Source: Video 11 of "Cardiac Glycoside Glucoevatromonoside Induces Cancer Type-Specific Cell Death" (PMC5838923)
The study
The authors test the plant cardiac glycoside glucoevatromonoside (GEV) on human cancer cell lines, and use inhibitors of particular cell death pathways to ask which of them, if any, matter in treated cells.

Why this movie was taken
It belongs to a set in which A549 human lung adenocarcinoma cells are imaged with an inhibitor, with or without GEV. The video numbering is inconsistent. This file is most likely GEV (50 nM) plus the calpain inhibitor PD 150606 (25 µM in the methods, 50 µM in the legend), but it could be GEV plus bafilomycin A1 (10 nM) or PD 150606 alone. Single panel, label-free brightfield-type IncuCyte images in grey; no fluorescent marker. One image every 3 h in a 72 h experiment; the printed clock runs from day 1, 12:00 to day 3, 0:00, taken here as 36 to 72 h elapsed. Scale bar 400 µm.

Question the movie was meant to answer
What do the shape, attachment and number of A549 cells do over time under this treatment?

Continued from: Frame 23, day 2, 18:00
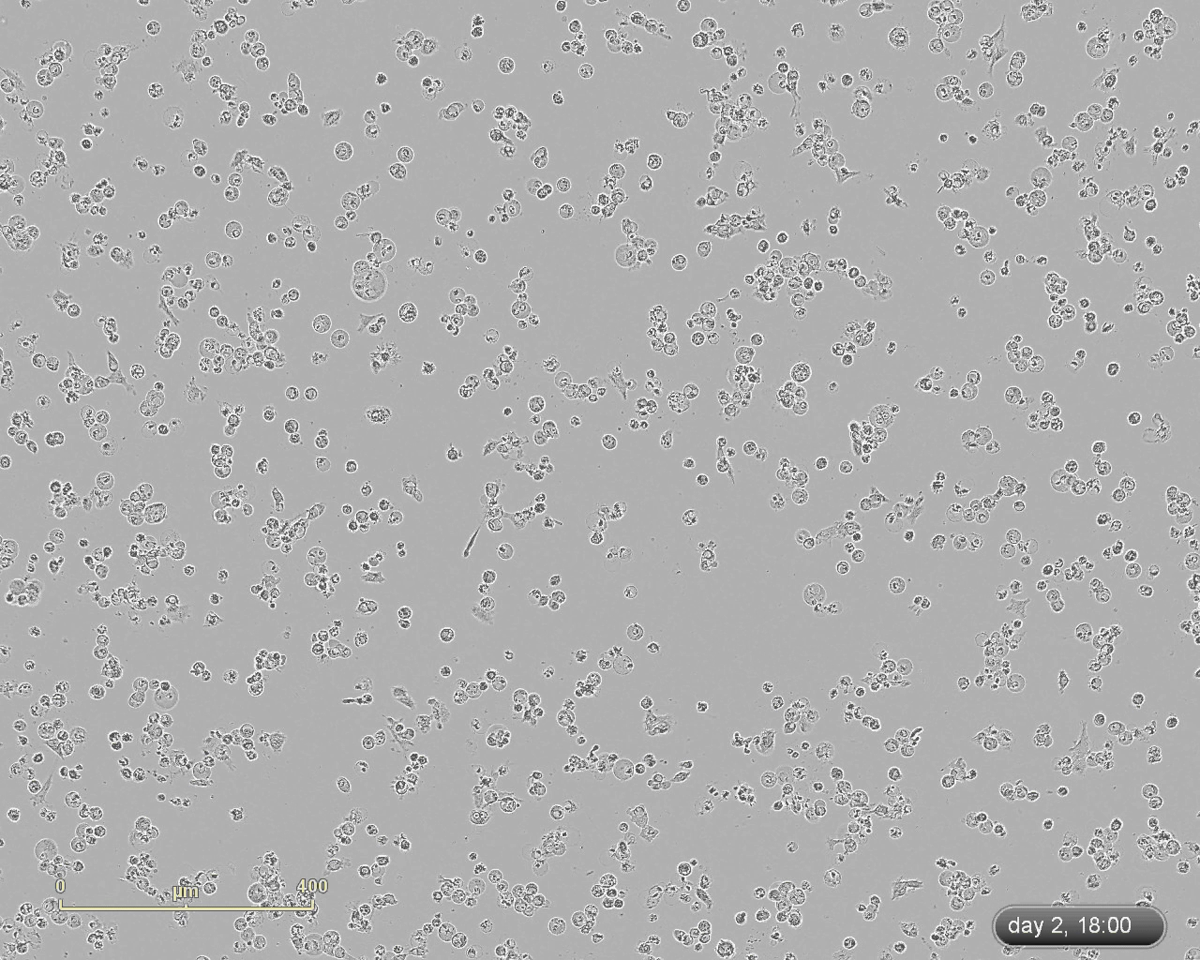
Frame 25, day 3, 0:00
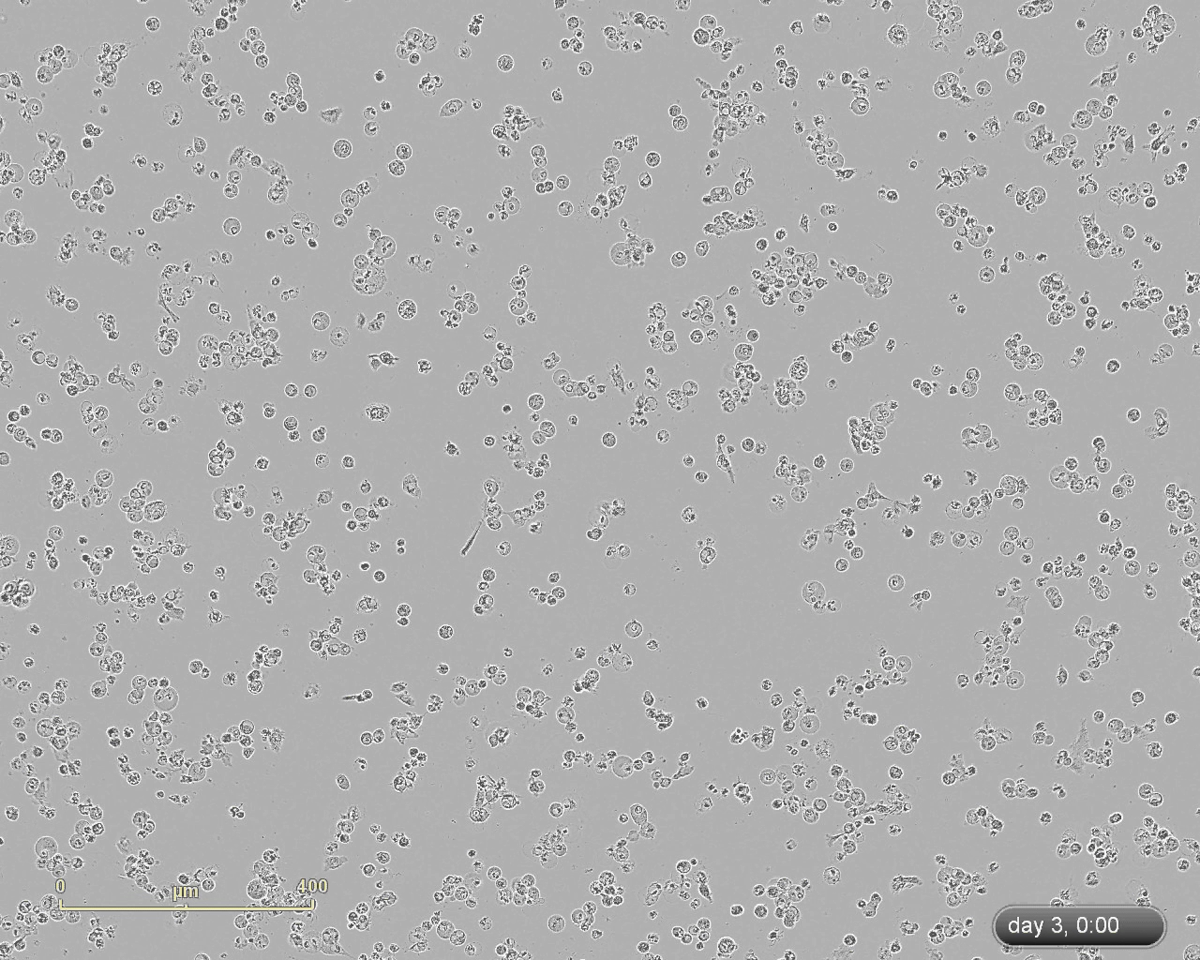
At 72 h the population remains rounded, and most of the few cells still gripping the substrate give way. The long spread cell between upper clusters narrows by 21:00 and is reduced to compact bodies by 0:00. Two pointed processes and a flat patch below a pair of spheres also disappear, while a row of elongated cells bunches into a rough clump by 21:00.

The largest sphere loses its bright, smooth rim by 21:00 and becomes ragged and granular, yet keeps its width of about 55 µm. Its membrane has probably failed and let soluble contents leak, leaving the dense remains in place, rather than the whole cell shrinking. The bubble-like sphere in a tight group, intact at 18:00, is gone by 21:00 while its neighbours stay, so it burst or floated off. Another large, pale sphere remains intact.

Some remodelling continues. The thin spindle reaches the neighbouring cluster by 21:00 and still lies against it at 0:00, and the ragged bridging cell there keeps its link. The spiky cell near the largest sphere becomes star-shaped by 21:00, then draws in to a compact body with two stiff points. Residual actin and ATP could support the extension.

I see no clear division or mass detachment. If PD 150606 accompanied GEV, calpain inhibition has not restored attachment or growth, but this alone cannot establish the death pathway.

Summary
A549 cells stay spread through integrin adhesions tied to actin, and the Na+/K+-ATPase maintains the ion balance this depends on. From other work, cardiac glycosides such as GEV block that pump, raising sodium in A549 cells [PMC8133365], and in human cells lower potassium and suppress protein synthesis [PMC2788214]. Treated non-rodent cells can swell and detach [PMC7498651]. Neither pump activity nor ions are measured here.

At 36 h (day 1, 12:00) many cells are already round and granular, singly or in clusters, among ragged spread cells. Over the next 36 h the remaining spread cells fail one by one. A tether disappears by day 1, 18:00, a bridge between cells parts by day 2, 6:00, and a long sheet retracts by day 2, 12:00. One small sphere fragments between 18:00 and 21:00 on day 1. From day 2, 6:00 a few spheres balloon, turn pale and break down or vanish, and the largest loses its smooth rim by day 2, 21:00 without shrinking. A minority still extend and retract processes, and one rounded cell respreads into a bridge, probably using residual ATP and actin. By 72 h (day 3, 0:00) rounded and fragmented bodies dominate, mostly still in place.

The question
The movie answers partly. Shape and attachment are clear: spread cells become round or fragmented and lose contact with the substrate, with only local extension. The same file starts at 0 h with spread cells, and most of the loss precedes these notes: the occupied area falls from about 66% of the field at 0 h to 46% at 36 h and 40% at 72 h. The untreated series instead fills in, from 67% to 83%, and the GEV-only series falls from 67% to 50%. Number is less certain. About 84% of separate bodies present at 36 h still have a body in place at 72 h (about 30% by chance), so there is no mass detachment, and I see no clear division, but fragments and dead cells cannot be separated from living ones. The rounding matches the GEV-only series, and the files that should show inhibitor alone lack it, so PD 150606 alone is unlikely. GEV plus bafilomycin is not excluded. If this is GEV plus PD 150606, calpain inhibition does not visibly preserve spreading. Starting densities differ and there are no replicates, so slight protection or added toxicity cannot be judged.

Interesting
First, rounded cells hold their positions for up to 36 h. Residual adhesions or retraction fibres may anchor them even after death. I am confident of the persistence, not its cause. Gentle washing, integrin or paxillin staining and a membrane-impermeant dye would test it.

Second, the largest sphere was an elongated, apparently multinucleate cell at 27 h and had rounded by 33 h. It stays smooth for more than a day, widening from about 50 to 55 µm, then loses its rim and turns granular between 18:00 and 21:00 on day 2 while keeping its width. Membrane failure after modest swelling fits better than volume collapse. Confidence in the sequence is high, in the cause low. DNA and membrane-integrity dyes, volume imaging and changes in medium osmolarity would test it.

Third, a few cells keep remodelling late, including a spindle that detaches from a cluster by day 2, 15:00 and reaches back to it by 21:00. They may have lower drug sensitivity or simply fail later; confidence is moderate that this is active movement. Actin and ATP reporters, sodium imaging and drug washout with single-cell tracking would test this.

